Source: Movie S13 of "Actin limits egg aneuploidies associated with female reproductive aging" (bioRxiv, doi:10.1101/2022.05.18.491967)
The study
The authors ask how the cytoskeleton (actin filaments and microtubules) affects sister chromatids in mouse eggs when cohesin, the protein complex that links sister chromatids, is reduced or removed. They deplete the cohesin subunit Rec8 with TRIM-Away (injected antibody plus the E3 ligase TRIM21, which sends the antibody-bound target to the proteasome), add cytoskeletal drugs, and film the chromosomes live.

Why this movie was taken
It is the drug-treated half of a pair; the control is a DMSO-treated egg. A live metaphase II-arrested egg from a young mouse, expressing TRIM21, was treated with 1 µM SiR-Tubulin, a fluorescent docetaxel derivative that stabilises microtubules, and then injected with concentrated Rec8 antiserum for full Rec8 degradation. Magenta: chromosomes (H2B-mRFP). Green: SiR-Tubulin, labelled "Stable microtubules" in the frames. Single panel, confocal z-stacks (about 40 µm deep, 1.5 µm sections) at 37°C, one time point every 5 min, printed clock 0 to 180 min. Scale bar 10 µm.

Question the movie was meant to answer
Where are the chromatids relative to the spindle over three hours, and how, if at all, do they move, when Rec8 is degraded in an egg treated with a microtubule-stabilising drug?

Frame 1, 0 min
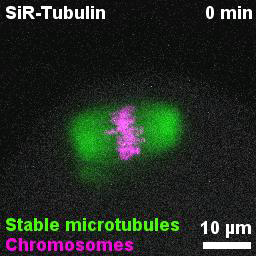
The egg is arrested at metaphase II, holding its sister chromatids together on a bipolar spindle while it waits for fertilisation. Each pair is linked by Rec8 cohesin, now mainly near the centromeres, and kinetochore microtubules pull the sisters toward opposite poles. Cohesin resists that pull, and the balance keeps chromosomes at the equator. Normally, fertilisation activates the APC/C and then separase, which cuts Rec8 and starts anaphase. Here TRIM21 and the antiserum send Rec8 to the proteasome without that cell-cycle signal, so the link should fail while the egg probably stays in its arrested state. Docetaxel-like SiR-Tubulin slows microtubule turnover and depolymerisation, so the experiment asks whether unlinked chromatids still need dynamic microtubules to move.

At 0 min the spindle is bipolar and the chromosomes still form a compact plate about 11 µm across, midway between the poles, so cohesion has not been lost on a large scale. SiR-Tubulin is concentrated in two broad polar masses, suggesting abundant stabilised microtubules there, with a fainter patch beside one pole that may be extra microtubules outside the main spindle. A few short projections leave the plate toward both poles; they could be chromosome arms or the first chromatids coming loose, and this frame cannot distinguish them.

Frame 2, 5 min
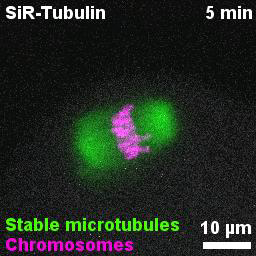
The chromosomes are still held together at the spindle equator, so five minutes has not been enough for sister separation on a large scale. Either enough Rec8 remains to resist kinetochore pulling, or the links are already weakening and the stabilised microtubules are not moving the chromatids apart; the frame cannot separate these. The plate keeps its length of about 11 µm, with no chromatids near the poles.

Plate and polar microtubules turn together by about 12°, so the spindle is reorienting as a unit, probably through cytoplasmic or cortical forces or slight drift of the egg. Two projections, about 2 to 3 µm long, now point toward one pole, while the earlier one on the opposite side is gone. That favours mobile chromosome arms over chromatids committed to a pole, although rotation could also have changed which arms are visible. The faint patch is still beside the same pole, now partly merged with its edge, so it could be a separate microtubule structure lying against the spindle or an outlying part of the polar array.

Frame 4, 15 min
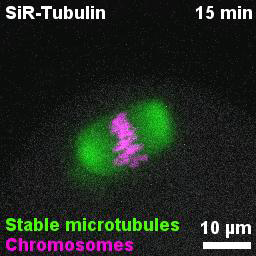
The chromosomes remain at the equator, but one half of the plate now frays toward both poles. At 5 min that half reached mainly toward one pole; by 15 min its chromatin extends about 4.5 µm from the spindle midline on the other side, up from under 3 µm, while on the first side it has drawn in from nearly 5 to 3 µm. Its total depth, about 7 µm, has hardly changed, and the other half stays compact. Extension in both directions could mean that Rec8 loss is letting some sisters begin to part under kinetochore pulling. Tilting chromosomes or splayed arms would look similar, and H2B does not mark the centromeres that would settle it.

One projection at the plate's edge persists toward the same pole without advancing, so it is not just a fleeting arm movement, but neither is it a chromatid travelling poleward. The bright polar microtubule masses remain about 15 µm apart, giving no sign of anaphase-like spindle elongation. A faint microtubule haze is still detectable beside one pole.

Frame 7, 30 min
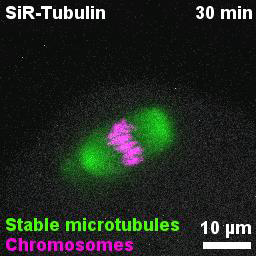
The chromosomes are still held at the spindle equator half an hour in, and the fraying seen at 15 min has reversed instead of progressing to anaphase. The projection at the plate's edge shortens by 25 min and is gone by 30 min, and its half of the plate narrows from about 6 to 7 µm to about 5 µm. Arms swinging or chromosomes tilting on kinetochore fibres fits this better than sister separation, since no piece ever left the plate. In the paired DMSO-treated egg, given the same Rec8 treatment without the stabiliser, chromatids are already scattered over about 20 µm at this time.

The opposite half has become slightly broader, so chromosomes are still rearranging locally without a net move toward either pole. Either enough Rec8 remains, or sisters are unlinked but stabilised kinetochore microtubules, probably slow to shorten, cannot draw them apart. The poles stay about 15 µm apart. SiR-Tubulin has become more concentrated at one pole, and the haze beside it persists, supporting microtubules outside the main spindle there.

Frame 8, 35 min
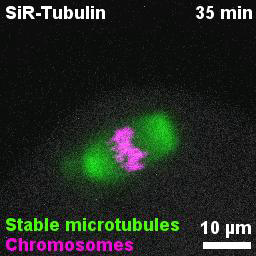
The chromosomes are loosening again at the equator: the half of the plate that was narrower at 30 min now spreads along the spindle axis, from about 5 µm to a little over 6 µm. Chromatin reaches toward both poles, and a small gap separates a fainter group on one side from the denser mass, so the retreat I described at 30 min was not a lasting recovery. Spreading both ways with a gap is what partial sister separation would produce as Rec8 falls, but tilted chromosomes or splayed arms could also do it, since individual sisters cannot be followed.

No chromatids have reached a pole. The poles remain about 15 µm apart while the whole spindle shifts by a little over 1 µm, so there is still no anaphase-like elongation. If some sisters are unlinked, stabilised kinetochore microtubules are probably limiting their poleward travel. SiR-Tubulin remains more concentrated at the same pole, so that pole may hold the denser bundle of stabilised microtubules, or simply lie in better focus.

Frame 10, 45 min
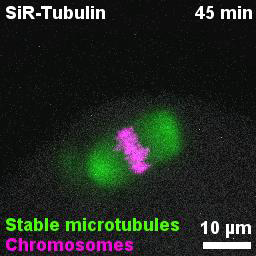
The chromosomes have drawn back together at the equator, so the loosening at 35 min was another reversible excursion and not the start of lasting poleward separation. The fainter group beside the gap merges with the denser mass by 40 min, and by 45 min that half of the plate has narrowed from a little over 6 µm to about 5 µm. Closing up does not by itself show that the sisters are linked: in another egg of this study, with partly degraded Rec8 and no stabiliser, two chromatids that had plainly separated returned to the plate within about 10 min. So the gap at 35 min remains unexplained.

Residual Rec8 could still be recoiling against the pull. Alternatively, sisters may already be unlinked but held near the equator, because stabilised kinetochore microtubules shorten too little while chromosome-arm motors probably push chromatin back from the poles. H2B alone cannot separate these.

One short projection toward a pole remains mid-plate. The poles stay about 15 µm apart while spindle and plate drift together by just over 1 µm, so no elongation accompanies these rearrangements.

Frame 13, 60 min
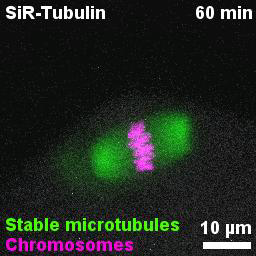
The chromosomes are still at the spindle equator after an hour, and the plate is now at its narrowest: its depth along the spindle has fallen from nearly 7 µm at the start to about 5 µm. The short projection lengthens slightly at 50 min, then merges into a broader, jagged plate at 55 min, about 6 µm across, and is gone by 60 min. Each disturbance has so far been re-centred, and no chromosome has been carried to a pole, so if Rec8 is falling, the effect is not yet visible as net separation.

Chromatin now forms several bands side by side, probably chromosomes lying roughly along the spindle axis. Whether each band still holds two linked sisters is unclear: residual Rec8, or microtubules too stable to draw free sisters apart, would look the same.

Spindle and plate turn together by about 10° and shift roughly 2 µm, with poles still 15 to 16 µm apart, so forces on the whole spindle move it without elongating it. The faint SiR-Tubulin patch, which had merged with one pole's edge, is now distinct, about 7 µm from the pole's brightest part.

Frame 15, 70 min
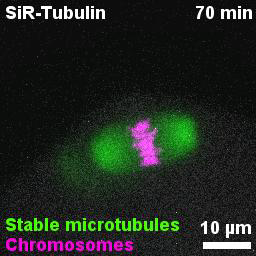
The chromosomes are still held at the equator at 70 min, and what moves is mostly short stretches of chromatin at the plate's surface. At 65 min one end of the plate bends toward a pole; by 70 min that bend has gone, and a thin, faint projection, about 1 to 2 µm long, reaches toward the same pole from a little further along, with smaller ones on the opposite side. Their thinness and quick turnover fit flexible chromosome arms better than whole chromatids being drawn by their kinetochores, though H2B cannot prove it. The remaining core stays dense, so either residual Rec8 still links the sisters or stabilised kinetochore fibres are not shortening enough to part them.

The spindle turns by another 5 to 7° and drifts about 1 µm, its poles still about 15 to 16 µm apart. The faint SiR-Tubulin patch beside one pole does not follow that pole's movement, which supports a separate structure, possibly a cytoplasmic microtubule array or polar-body microtubules.

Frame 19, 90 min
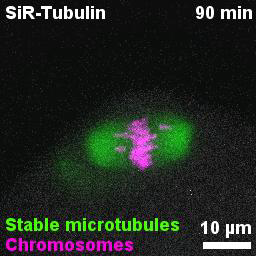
Chromatin is now leaving the plate toward both poles, the clearest sign so far that cohesion is failing. The plate broadens and grows more jagged by 80 min, then a faint piece stretches from one end toward a pole at 85 min. By 90 min two small pieces, each about 2.5 µm long, lie clear of the plate on opposite sides, about 4 and 6 µm from its centre, while another projection reaches toward one pole. They match the size of the free chromatids in the paired DMSO-treated egg, mostly 2 to 3 µm, which suggests single chromatids pulled by their kinetochores, though misaligned whole chromosomes, or connections outside the imaged depth, remain possible.

Stabilised kinetochore fibres can therefore probably carry some chromatin poleward, perhaps through residual depolymerisation or microtubule flux. Most chromatin stays in an 11 µm plate, so separation is piecemeal, limited by uneven Rec8 loss, slow microtubules or both. The poles remain about 15 to 16 µm apart as the spindle turns by about 10°, so this movement needs no spindle elongation.

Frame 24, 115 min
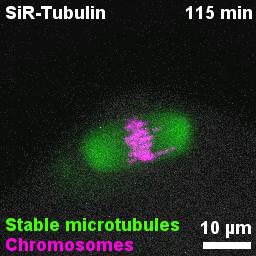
The pieces that left the plate at 90 min do not stay out. The one facing one pole is no longer separate by 95 min, while its counterpart lies closer to the plate then and has rejoined it or left the visible volume by 100 min. Free chromatids that change direction could do this, through fibre regrowth or arm-directed pushing, as could stretched chromosomes recoiling on residual cohesin. In another egg of this study, with partly degraded Rec8 and no stabiliser, separated chromatids also returned to the plate within about 10 min, so coming back neither proves a surviving link nor needs the drug.

The plate then frays toward both poles by 105 min. Thin strands reach one pole's side at 110 min and retract, while a strand at one end extends the other way from about 2 to 5 µm by 115 min. A faint piece also lies clear of the plate on that side, near its other end, about 4 µm from the centre. Mouse chromosomes are telocentric (PMC8486315), so the strand may be a chromatid drawn out centromere-first, its arm still trailing in the plate. Stabilised fibres thus seem to permit brief pulls, without sustained transport so far. The spindle tilts about 10°, its poles about 16 µm apart.

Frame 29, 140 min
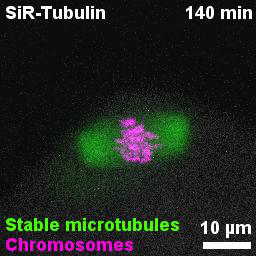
The chromosomes keep sending chromatin toward the poles, but still nothing stays there. The strand that reached 5 µm from one plate end at 115 min is gone by 120 min. The faint piece near the opposite end was about 4 µm from the plate's centre at 115 min; a small piece on the same side now sits about 6 µm out, near that pole's microtubule mass, so it may be the same one, still moving poleward. Faint chromatin from that end stretches toward the pole again by 130 min, then moves back. Meanwhile, the first end sends a strand toward the other pole, about 2 µm long at 130 min and 4 µm at 135 min, which is gone by 140 min.

Such fast reversals suggest that some kinetochore fibres can still change length or slide, or that stretched chromatin recoils; leaving the imaged depth could also hide a piece. The plate loosens, too, to about 8 µm deep, and half of it spreads as separate clumps and bands. That fits weakening cohesion, with stabilised microtubules probably preventing sustained poleward travel, although residual Rec8 remains possible. The poles stay about 16 µm apart, so no spindle elongation accompanies this.

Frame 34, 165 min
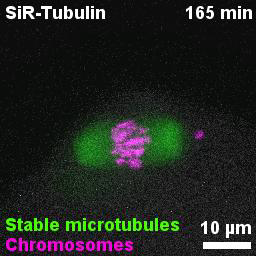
At least one piece of chromatin now leaves the plate and is still away at 165 min, the strongest evidence yet that Rec8 loss is freeing sister chromatids. At 145 min, pieces about 2 µm long sit on opposite sides of the plate, about 6 and 5 µm from its centre and nearly on one line along the spindle, as two sisters pulled to opposite poles would. At 150 min two pieces lie on one pole's side, at about 5 and 10 µm; if the outer one is the piece seen at 6 µm, it moved about 0.8 µm per minute. An outer piece reaches the pole's outer edge at 155 min and is 14 to 15 µm away at 160 and 165 min, clear of the spindle. Stabilised microtubules therefore do not prevent every long journey.

Kinetochore pulling can explain travel to a pole, but not past it; actin-driven cytoplasmic forces or outward microtubules may carry it on.

Other pieces still come and go: one reaches the same polar mass at 160 min and is gone by 165 min. The rest stay equatorial, in parallel clumps spread about 7 to 8 µm, with poles 15 to 17 µm apart. Most chromatids are therefore still being held back, by stable microtubules or residual cohesin.

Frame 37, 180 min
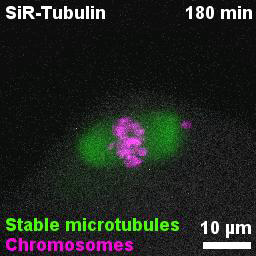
The chromosomes end the three hours still mostly at the spindle equator, with no wholesale separation of sisters toward the poles. They form a plate about 7 µm deep, loosened into clumps with gaps between them. A small projection toward one pole is gone by 175 min, and a faint piece now lies about 4 µm from the plate's centre on the opposite side.

The escaped chromatin moves back, from about 14.5 to 12.5 µm from the plate's centre by 175 min, then sits at the outer edge of the polar microtubules, still separate. Microtubules may be recapturing it, or cytoplasmic flow carrying it back.

The poles stay about 15 µm apart. The paired DMSO-treated egg behaves very differently: its plate breaks up between 10 and 20 min and its chromatids span about 25 µm by 50 min. That contrast makes stabilised microtubules the likely cause of the confinement here. They could act by shortening too little, or by pulling so weakly that remaining links survive; in human cells held in metaphase, taxol likewise keeps chromosomes from scattering (PMC3149067). Rec8 is not measured in this egg, so residual cohesin remains possible.

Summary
In the arrested egg, Rec8 cohesin holds sister chromatids together against kinetochore pulling; here TRIM-Away targets Rec8 while SiR-Tubulin stabilises the microtubules that pull. At 0 min the chromosomes form a plate about 11 µm across, midway along a bipolar spindle. For the first hour the plate frays slightly (15, 35 and 55 min) and tightens again, with a net narrowing from nearly 7 to 5 µm deep by 60 min. From 85 to 90 min chromatin moves off the plate toward both poles, though most pieces return or vanish within 5 to 10 min; a strand about 5 µm long at 115 min is gone by 120 min. One piece, probably the same throughout, crosses a polar microtubule mass at 150 to 155 min, goes beyond it, then sits at its outer edge by 180 min. The remaining chromosomes loosen into clumps 7 to 8 µm deep. The poles stay 15 to 17 µm apart with no lasting increase, so the spindle never elongates as in anaphase. Weakening cohesion opposed by slow microtubules probably explains this.

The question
Most chromatin stays at the spindle equator for three hours (0, 60 and 180 min). It moves by short, reversible excursions toward either pole, mainly after 80 min (90, 115 and 135 min), and only one visible piece ends beyond a pole (160 to 180 min). No mass separation occurs. The paired DMSO-treated egg, with the same Rec8 treatment, loses its plate between 10 and 20 min and spreads its chromatids over about 25 µm by 50 min, so the confinement here most likely comes from microtubule stabilisation. That is one egg of each kind. The movement question is answered only partly: H2B shows neither centromeres nor individual sisters, and Rec8 is not measured, so free sisters held back by slow fibres cannot be told from sisters still linked because the pull on them is weak. In human cells held in metaphase, suppressing microtubule dynamics with taxol also reduces scattering (PMC3149067).

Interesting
Chromatin travels past a pole, to 14 to 15 µm from the plate's centre, then returns to about 12 µm. Cytoplasmic actin or microtubules outside the spindle might carry it. In another DMSO-treated egg of this study, chromatids also reach about 16 µm from the plate, so such distances do not need the stabiliser. I am fairly sure of the displacement but unsure of the cause; label actin and kinetochores, then repeat with cytochalasin D.

Strands extend 4 to 5 µm and disappear within 5 to 10 min, despite microtubule stabilisation. Separated chromatids also return to the plate within about 10 min in an unstabilised egg with partly degraded Rec8, so return may be ordinary re-centring of free chromatids; fibre length changes or elastic recoil remain possible. I am moderately confident that these are real reversals; film centromeres with a major-satellite marker every few seconds, and measure microtubule flux by photoactivation.

A faint SiR-Tubulin patch beside one pole does not follow that pole's movement at 70 min, is clearest from about 50 to 115 min and then fades to about half that strength. It could be a cytoplasmic microtubule array or polar-body microtubules; the spindle signal also falls by about a third over the movie, so dye loss may contribute to the fading. My confidence in its identity is low; a membrane marker would locate the polar body, and a pericentrin label would show whether the patch contains an organising centre.

